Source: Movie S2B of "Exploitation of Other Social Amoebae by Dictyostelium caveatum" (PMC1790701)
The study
The authors mix D. caveatum with other social amoebae and use live-cell microscopy to see how the species interact, at the level of single cells and of whole populations developing after food is removed.

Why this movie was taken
It is the mixed-species film, to be compared with a film of D. discoideum alone (Movie S2A) under the same conditions. Starving cells were mixed at 1 D. caveatum to 1000 D. discoideum and placed in a chamber with Phytagel (2% in buffer), imaged through a 5x objective. D. discoideum expresses GFP; D. caveatum was stained beforehand with Cell Tracker Red dye. Fluorescence is shown in greyscale. The panels are not labelled; top left appears to be phase contrast, top right probably GFP (D. discoideum), bottom left probably Cell Tracker Red (D. caveatum); bottom right is blank. The printed clock runs from 00:00:00 to 61:50:50, apparently hours:minutes:seconds, about 10 min per frame; the methods state recording every 45 s, so frames were probably skipped. Time zero is the start of recording. No scale bar in the frames shown.

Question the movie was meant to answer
How do the cells of each species move and organise over time in the starving mixture, and what becomes of each population?

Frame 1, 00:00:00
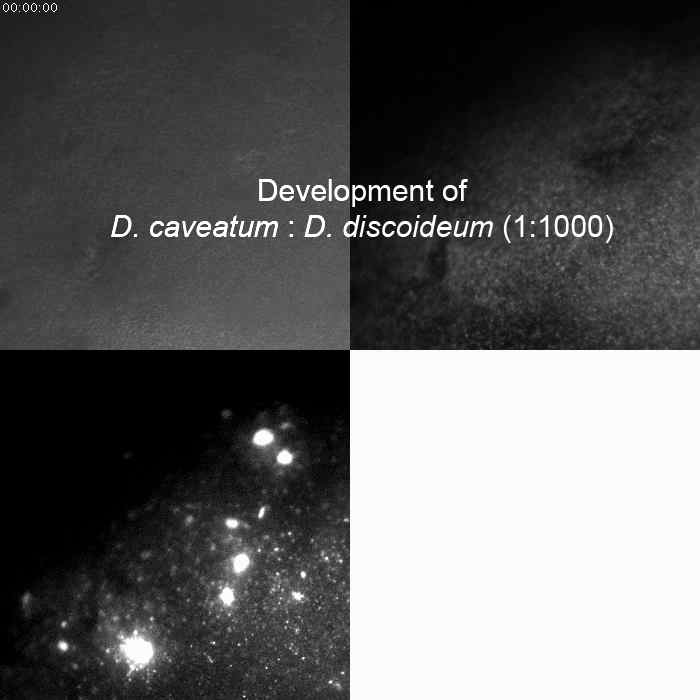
Starving social amoebae share this chamber, with about a thousand D. discoideum for every D. caveatum. In D. discoideum, starvation normally switches cells from feeding to cooperation: they release and relay pulses of cAMP, crawl up the resulting gradients and stream into mounds, which become slugs and then fruiting bodies of stalk and spores. D. caveatum also develops this way, but it is known to prey on other social amoebae by phagocytosis, so its neighbours remain food after the bacteria are gone. The experiment asks whether so rare a predator can join and exploit its host's aggregates, and what that does to development.

At the start of recording, the D. discoideum cells have not visibly organised: the probable GFP signal forms a fine-grained, uneven lawn that fades toward one side, without streams or mounds. Its dark patches may be thinner cell cover or uneven focus. The probable Cell Tracker signal is scattered through the same region as small specks and a few much larger bright bodies. The larger bodies are probably clumps of D. caveatum, though dye aggregates are possible; the faintest specks could include out-of-focus cells or GFP bleed-through, so counting predators here would be unsafe. Neither feeding nor directed movement can be judged from one frame.

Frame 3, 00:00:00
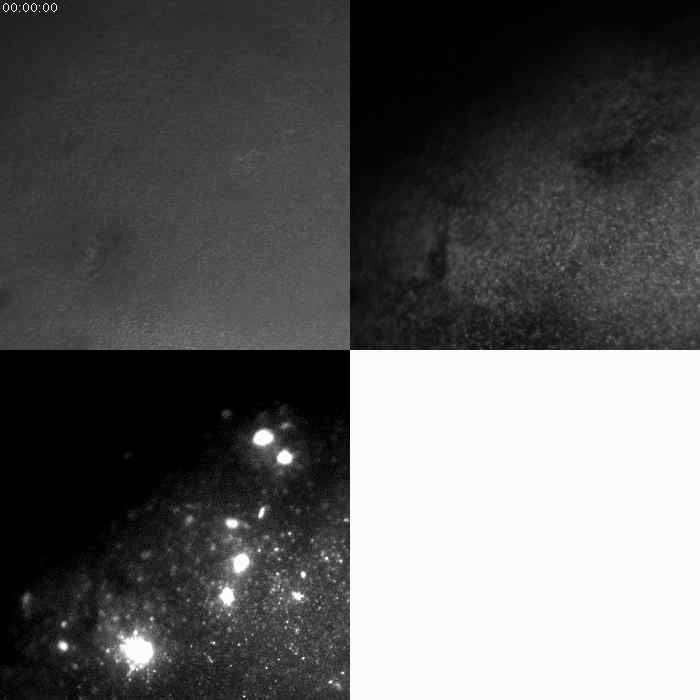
Neither population has moved or reorganised, because the clock still reads zero and this is the same moment of the starving mixture. The movie's own labels now confirm the markers: GFP reports D. discoideum and Cell Tracker Red reports D. caveatum, so "probable" can be dropped for the channel identities, although the doubts about individual faint specks remain.

The starting layout gives a baseline for predation. The D. discoideum lawn shows no obvious cleared halo around the largest D. caveatum-labelled bodies, and its darkest patches do not line up with them. Those patches are therefore unlikely to be places where prey has already been eaten. One lies near a faint dark area in phase contrast, which fits uneven cell cover or surface relief. If feeding later depletes the prey, the GFP signal should thin or break up from this state, but GFP loss alone would not prove ingestion.

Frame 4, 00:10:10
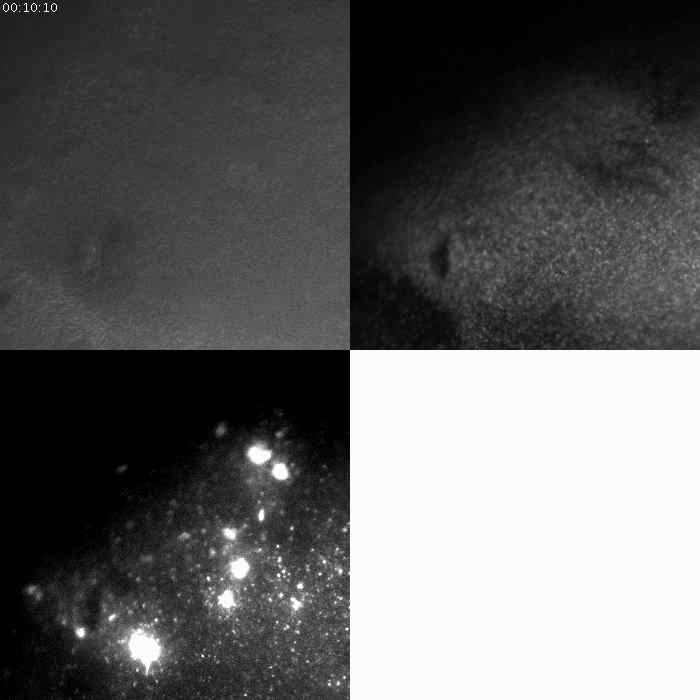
The cell layer and the dye-labelled bodies in it shift together, more like a fresh preparation settling than like cells crawling. The upper D. caveatum bodies move inward by about 4-5% of the field width, a small one at the lower-left margin moves slightly farther the opposite way, and those deeper inside move much less, so simple stage drift does not explain the pattern. Whole clumps travel intact, so settling or a deforming gel is the likelier cause. Early starvation strengthens cell adhesion, so contraction of a cohesive sheet that carries the predators remains possible. The GFP-labelled D. discoideum layer also pulls back at its lower-left corner, leaving a fairly sharp edge matched in phase contrast. There are no streams to indicate cAMP-guided aggregation.

A dark slit near that edge is now sharper and also appears in the dye channel, supporting a real gap rather than local feeding. Some clumps look more ragged, perhaps as cells spread out, though focus may contribute.

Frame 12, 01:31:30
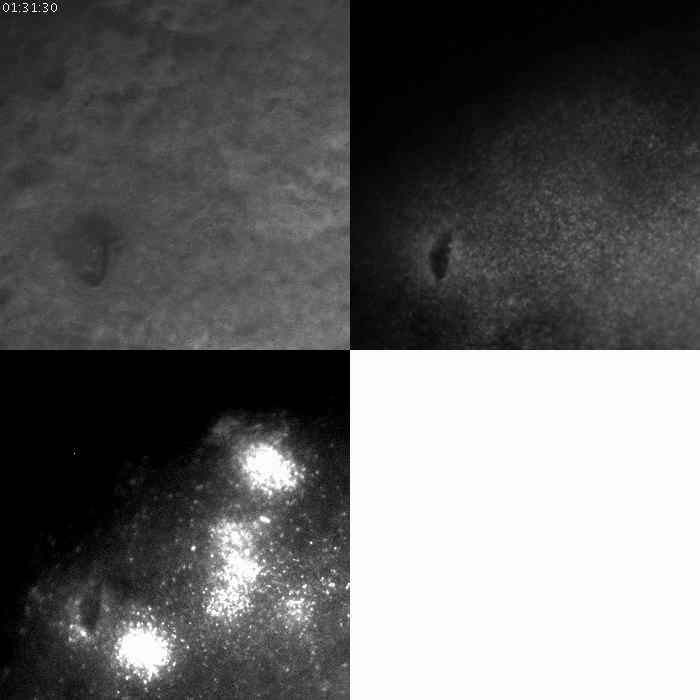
The D. caveatum clumps are coming apart as their cells crawl out among the prey. Each compact dye-labelled body loosens into a halo of separate bright specks. A small central clump goes first, by about 40 min. The upper pair then merges into one cloud, and by about 80 min three central clumps form a continuous patch. Crisp individual specks argue against simple defocus and make dye aggregates unlikely for these bodies. The roughly even spread suggests random motility of cells losing their grip on one another, perhaps aided by the search for prey, although ingestion cannot be resolved. One small rod turns without dispersing, so it may be debris.

D. discoideum forms no streams or mounds, and its lawn does not thin around the predators. Its sharp corner and upper dark patch fade as signal fills in and the inward shift stops within about half an hour, as expected of settling or a relaxing gel. The slit persists, probably a physical gap. Slight GFP dimming could be bleaching or focus.

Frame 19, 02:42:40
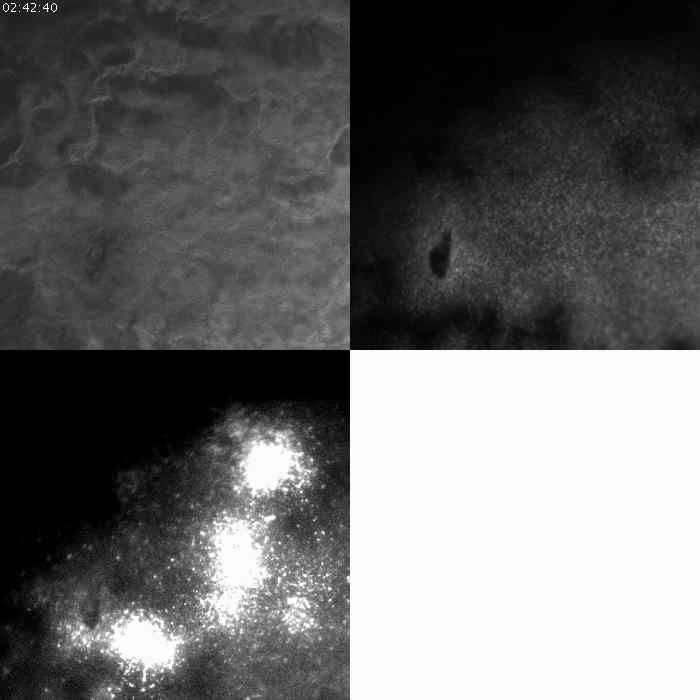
The D. discoideum layer is starting to lose its uniformity, probably through early gathering of starving cells that stick together and pull toward one another. In phase contrast, ridges and hollows appear in the upper part of the layer from about 02:00 and sharpen into a network. By about 02:20 the GFP lawn is thinning along its lower margin and in a patch between the upper and central D. caveatum clouds, and both dark areas then deepen. They lie outside the dense clouds, which favours cells moving away over being eaten, although the dye haze shows no consistent loss there and gel deformation remains possible. No convergent streams yet show cAMP-guided aggregation.

The D. caveatum clouds keep spreading. Their bright areas grow by roughly half to four-fifths during this interval; the central one fills in and widens by about a third, and the lower one lengthens toward cells beside the slit. The upper cloud's growth slows after about 02:20, perhaps as the surrounding sheet begins to hold its cells. Focus or thickness could also enlarge a bright area.

Correction: ridges where GFP is dark suggest that the lawn's fade is partly uneven illumination, not absence of cells.

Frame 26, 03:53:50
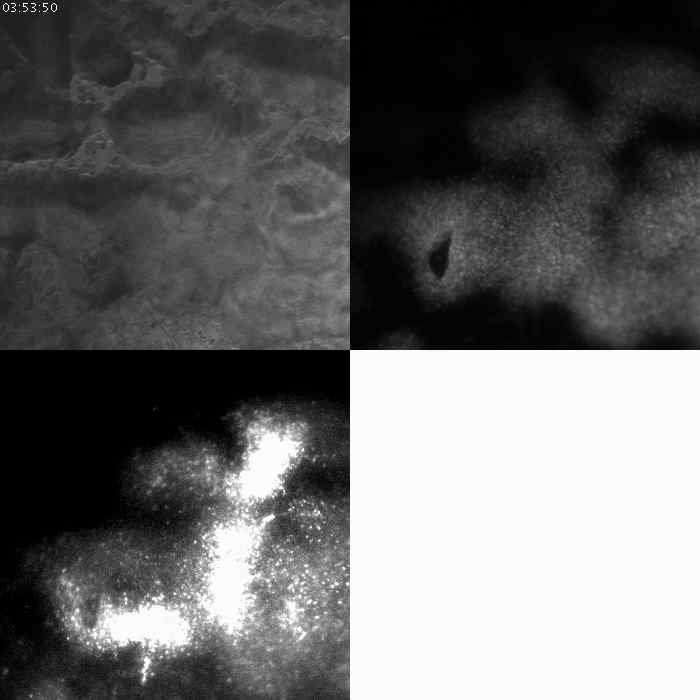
The D. discoideum layer is breaking into thick, joined lobes, as expected when a starving, cohesive sheet begins to gather into aggregation territories. The small GFP-poor patches open into broad gaps, mostly between about 03:00 and 03:30, then change more slowly. Cells also withdraw from the lower margin, and phase contrast shows sharper ridges and a curved rim beside the right-hand lobe. These matching edges strengthen the case for real cell movement. cAMP relay may be guiding it, but no narrow streams prove that, and adhesion-driven contraction could suffice.

D. caveatum is mostly reshaped along with its hosts. The upper cloud stretches along a bridge of prey cells until it nearly meets the central one, and the lower cloud spreads sideways along its lobe's edge, leaving a thin dyed tail in the cleared zone. A similar spike already jutted from this clump at ten minutes, so the tail may be a dyed fibre rather than a file of cells. The shared borders suggest passive transport or common guidance, although GFP bleed-through could contribute to the dye haze. The gaps lie beside the predator clouds rather than beneath them, so local feeding is an unlikely main cause.

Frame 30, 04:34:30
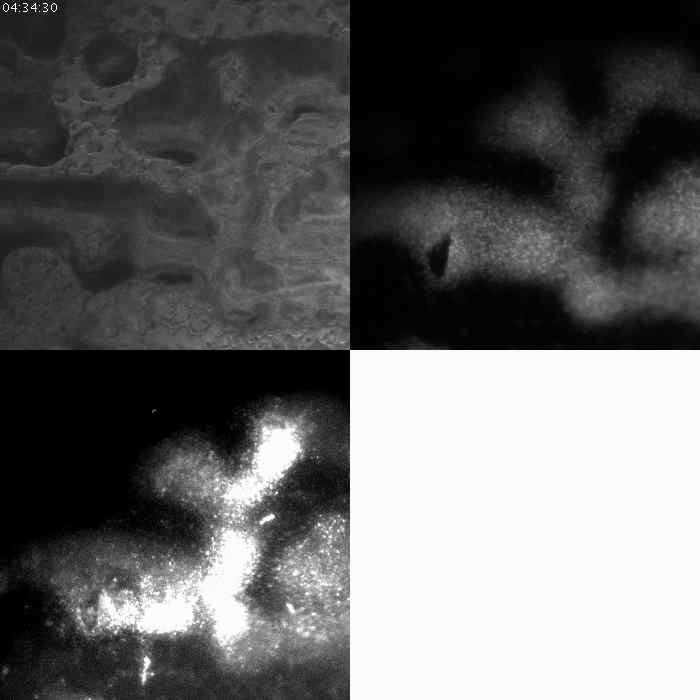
The D. discoideum layer is condensing into broad, stream-like bands joined at junctions, a step closer to aggregation. GFP-labelled cells withdraw from the lower margin, the bridge to the upper lobes narrows, and from about 04:14 the right-hand lobe pulls clear of the central trunk. Phase contrast shows matching bands and rounded hollows. The timing fits cAMP-guided aggregation, but cohesive contraction could make similar strands, and frames 10 minutes apart would undersample cAMP waves, which typically recur every several minutes.

D. caveatum is gathered along with its hosts. The upper cloud stretches down the narrowing bridge, while the central cloud bends and its lower end joins the lower cloud. Scattered labelled cells retreat with the right-hand lobe, suggesting shared guidance or passive carriage; feeding remains unresolved.

The small rod stays put as cells leave, strengthening the case for debris. The slit also holds its place while the layer thins beside it, so a fixed gel or chamber feature now seems likelier than a gap within the sheet.

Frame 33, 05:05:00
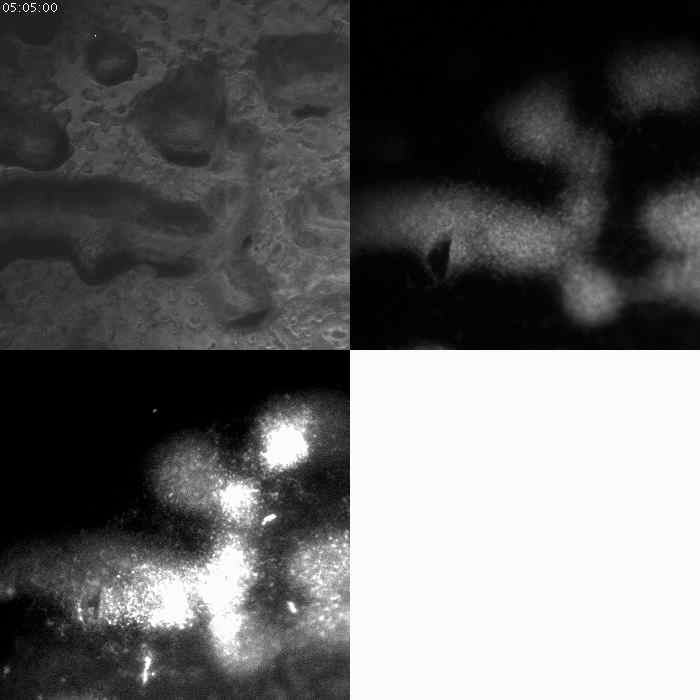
The starving layer is resolving from joined bands into separate, rounded aggregates, probably because cells gather toward local centres while adhesion pulls each mass together. GFP-labelled D. discoideum drains from the bridge to the upper-right lobe, which detaches by about 04:55. The lower junction rounds into a mound, and its link to the right-hand lobe thins. Chemotaxis to cAMP could direct this, but adhesive contraction could also break thin bridges.

D. caveatum is partitioned among these aggregates. Its upper cloud necks by 04:45 and then splits: one part rounds up inside the detached lobe, the other stays where the upper-left lobe meets the trunk. The lower cloud draws in from its band's edge. Predators thus enter several aggregates, by guidance or carriage, with ingestion still unresolved.

Correction: the smooth, dark phase-contrast areas I called hollows match the GFP-rich lobes, so they are probably thick aggregates, and the textured network between them is thinner, depleted ground.

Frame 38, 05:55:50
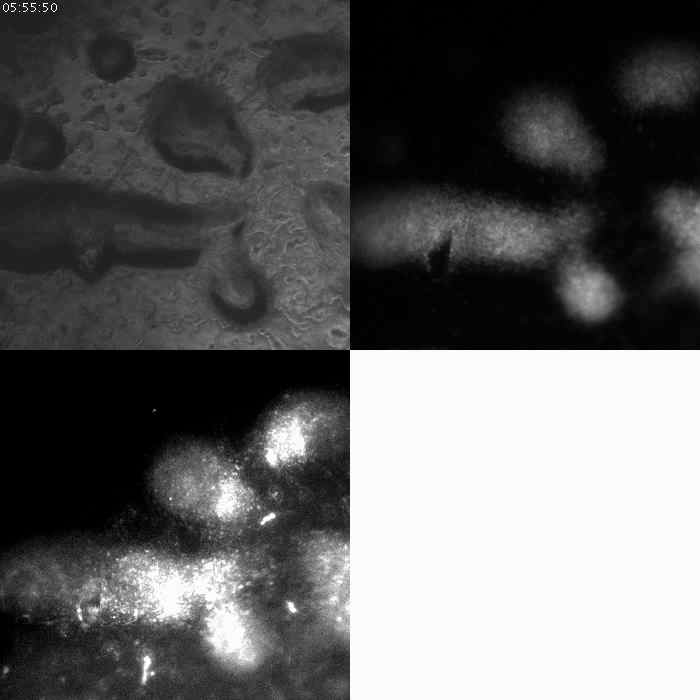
The starving layer is finishing its breakup into separate aggregates, with cells withdrawing from the last bridges into the masses at either end. The GFP-labelled trunk below the upper-left lobe thins first, then parts around 05:35 to 05:45; the freed lobe draws in its tail and becomes an oval mound. The lower mound has also lost its link to the right-hand lobe but keeps a short neck to the long band, which remains elongated. Cell adhesion and chemotaxis to cAMP could both drive this retraction.

D. caveatum is divided by the same break. One cluster is pulled into the oval mound but stays at the end where it entered, so mixing is slow; the rest retreats into the band or the lower mound. In the upper-right lobe the compact predator core becomes smaller and more granular, perhaps as its cells disperse, though bleaching or focus could contribute. GFP is dim at the band's predator-rich end, but the predator-rich lower mound stays bright, so thinning explains this at least as well as feeding.

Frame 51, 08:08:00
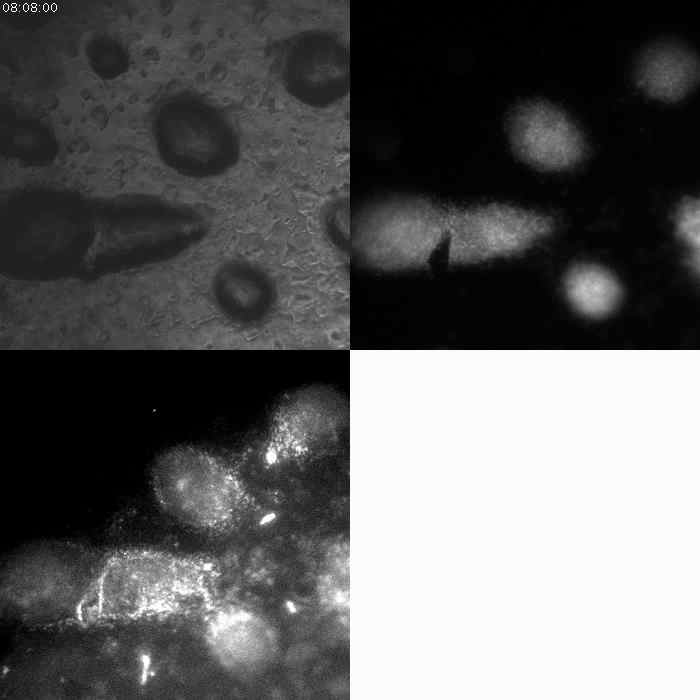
The starving D. discoideum masses are compacting into smoother mounds, and D. caveatum is left mainly at their edges. The lower mound's neck parts between about 06:35 and 07:05, and the mound rounds up. The long band draws its end into a taper and becomes notched at the slit, which half separates a smooth, predator-poor lobe from a predator-rich one; their GFP is still continuous above the notch. The right-hand lobe draws back toward the edge of the field. Adhesion and inward chemotaxis probably drive this; no tip has emerged.

Between about 06:15 and 07:05, the predators' saturated core in the band gives way to an outline of labelled cells, including a line at the slit. In the two upper mounds, labelled cells sit along or just outside the margin where the old bridges were. Weaker adhesion to the host could exclude or strand them, though cells lifted out of focus in thicker mounds would also dim the interior. The lower mound keeps a diffuse signal, so exclusion is not uniform.

Correction: the upper-right cluster's shrinkage need not mean dispersal inside that mound, since its host has partly withdrawn from it. Ingestion remains unresolved.

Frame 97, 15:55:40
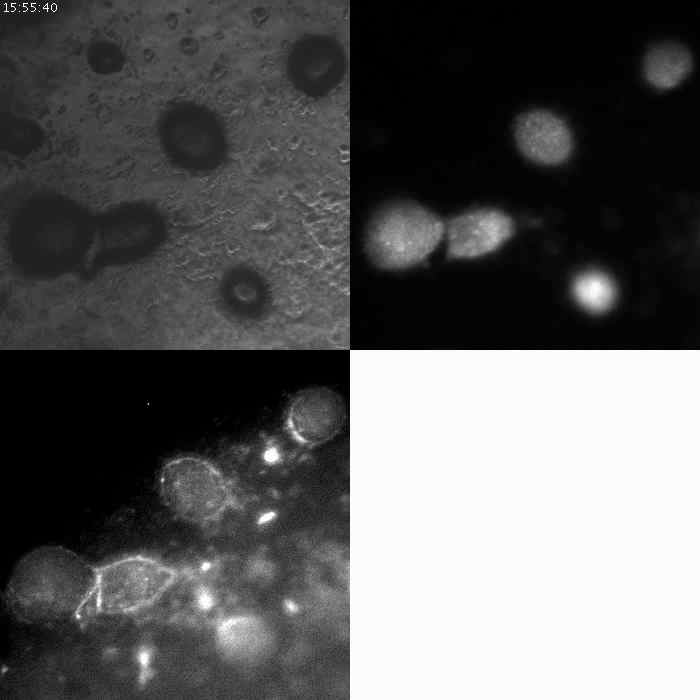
The D. discoideum aggregates tighten into smooth mounds and then stall, with no tip or slug visible by nearly 16 h. The band's taper retracts mostly before about 10:40, its two GFP-labelled lobes separate while still touching in phase contrast, and the right-hand lobe withdraws out of the field by about 10 h; change then slows. In the film of D. discoideum alone (Movie S2A), mounds form on a similar schedule but raise tips by about 10 h, become slugs by 11-13 h and lift heads on stalks from about 16 h. The stall is therefore unlikely to be a chamber effect and fits D. caveatum's known arrest of prey at the mound stage.

The D. caveatum dye sharpens into thin outlines around the mounds. As the cloud beside the upper-right mound empties, a bright arc builds on its facing edge, so labelled cells probably gather at the surface; dyed material in the slime sheath is an alternative. Other remnants condense into small clumps. The mounds' GFP areas shrink, from compaction, feeding or both. Their total GFP also declines after about 10 h, but the dye dims too, so this is not yet selective loss of hosts.

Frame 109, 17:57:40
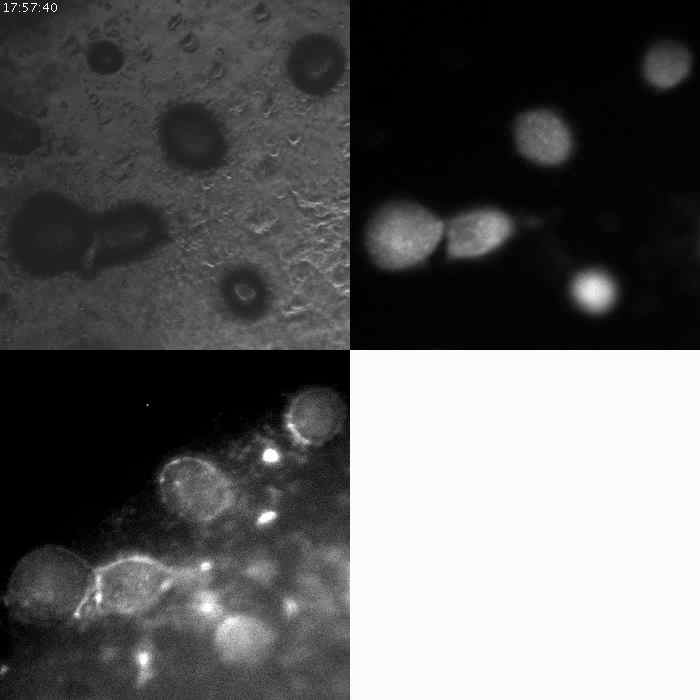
The D. discoideum mounds stay stalled. Their GFP areas and positions barely change over two hours and no tip emerges, whereas D. discoideum alone is already lifting heads on stalks at this age (Movie S2A), so a developmental block is much likelier than a slow chamber. Net prey loss is too small to see here. Feeding could still be under way, because Cell Tracker is diluted at each division and well-fed predators could multiply while becoming harder to detect.

The labelled D. caveatum rearrange slowly at the mound surfaces. On the predator-rich lobe, a bright knot appears on the lower edge near the taper by about 17:17. The line at the slit and the arc on the upper-right mound become more beaded by the end. This uneven, shifting pattern favours cells gathering at the surface over dye fixed in the slime sheath. A hazy labelled strand fills in between the taper and a nearby clump, while haze beside the oval mound clears, probably as stragglers join or leave, though focus could contribute.

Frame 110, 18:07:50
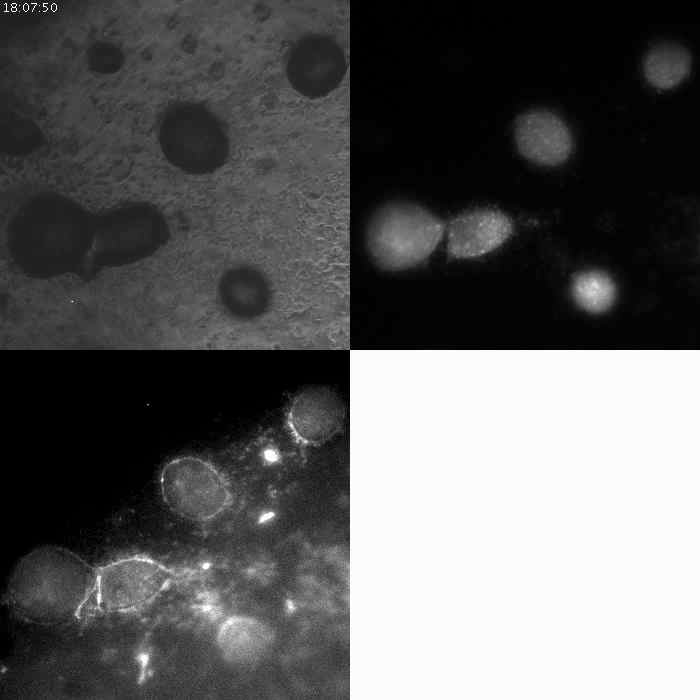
The mounds remain stalled. Every D. discoideum mass keeps its position and approximate GFP area, and no tip appears. Both fluorescence channels sharpen within 10 minutes and the phase-contrast look of the mounds shifts with them, so refocusing, not development, explains nearly all of the change, including the blunter taper in phase contrast and a sudden drop of about a tenth in GFP.

The sharper view does show how the populations are arranged. The haze between the taper, nearby clumps and lower mound resolves into many separate dye-labelled specks, probably D. caveatum outside the mounds, and more specks fringe the oval and upper-right mounds. GFP in the predator-rich lobe now looks punctate. The puncta could be individual host cells or freshly eaten prey, although GFP dims in acidic food vacuoles. Faint GFP specks beyond the taper could be stragglers, eaten prey or bleed-through.

Correction: the dye outlines and the line at the slit now look thin and largely continuous, so the earlier beading was partly defocus, and dye in the slime sheath remains plausible alongside surface cells.

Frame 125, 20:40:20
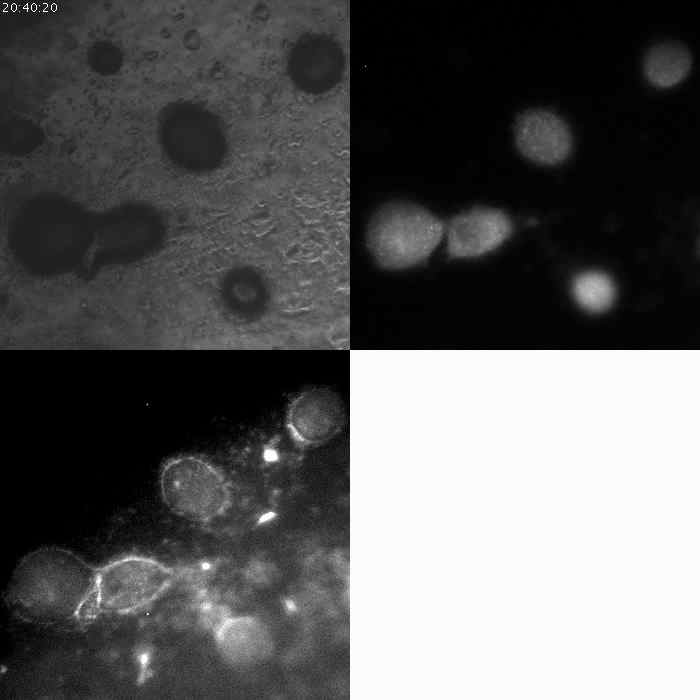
The D. discoideum mounds remain stalled for another two and a half hours: each keeps its position and approximate GFP area, and none raises a tip. Host signal nevertheless begins to ebb, because total GFP falls by about 9-15% in every mound, somewhat more than the dye does. That could be early prey loss, but bleaching or lower host expression would look the same. The GFP puncta in the predator-rich lobe blur into a diffuse signal, but the dye specks outside soften too, so focus drift explains this at least as well as digestion.

Dye-labelled material keeps rearranging locally at the mound margins. On the upper-right mound, a granular arc gathers into a short, bright streak, and along the predator-rich lobe's lower edge the knot near the taper gives way to a more even line. Slow surface crawling by D. caveatum could do this, although dyed sheath remains possible. In the oval mound, a labelled spot first seen before the refocusing is sharp again and stays put. It may be a predator or small cluster within the prey, or one lying on the surface; ingestion is unresolved.

The ground beyond the taper grows coarser in phase contrast, from gel wrinkling or residual cells.

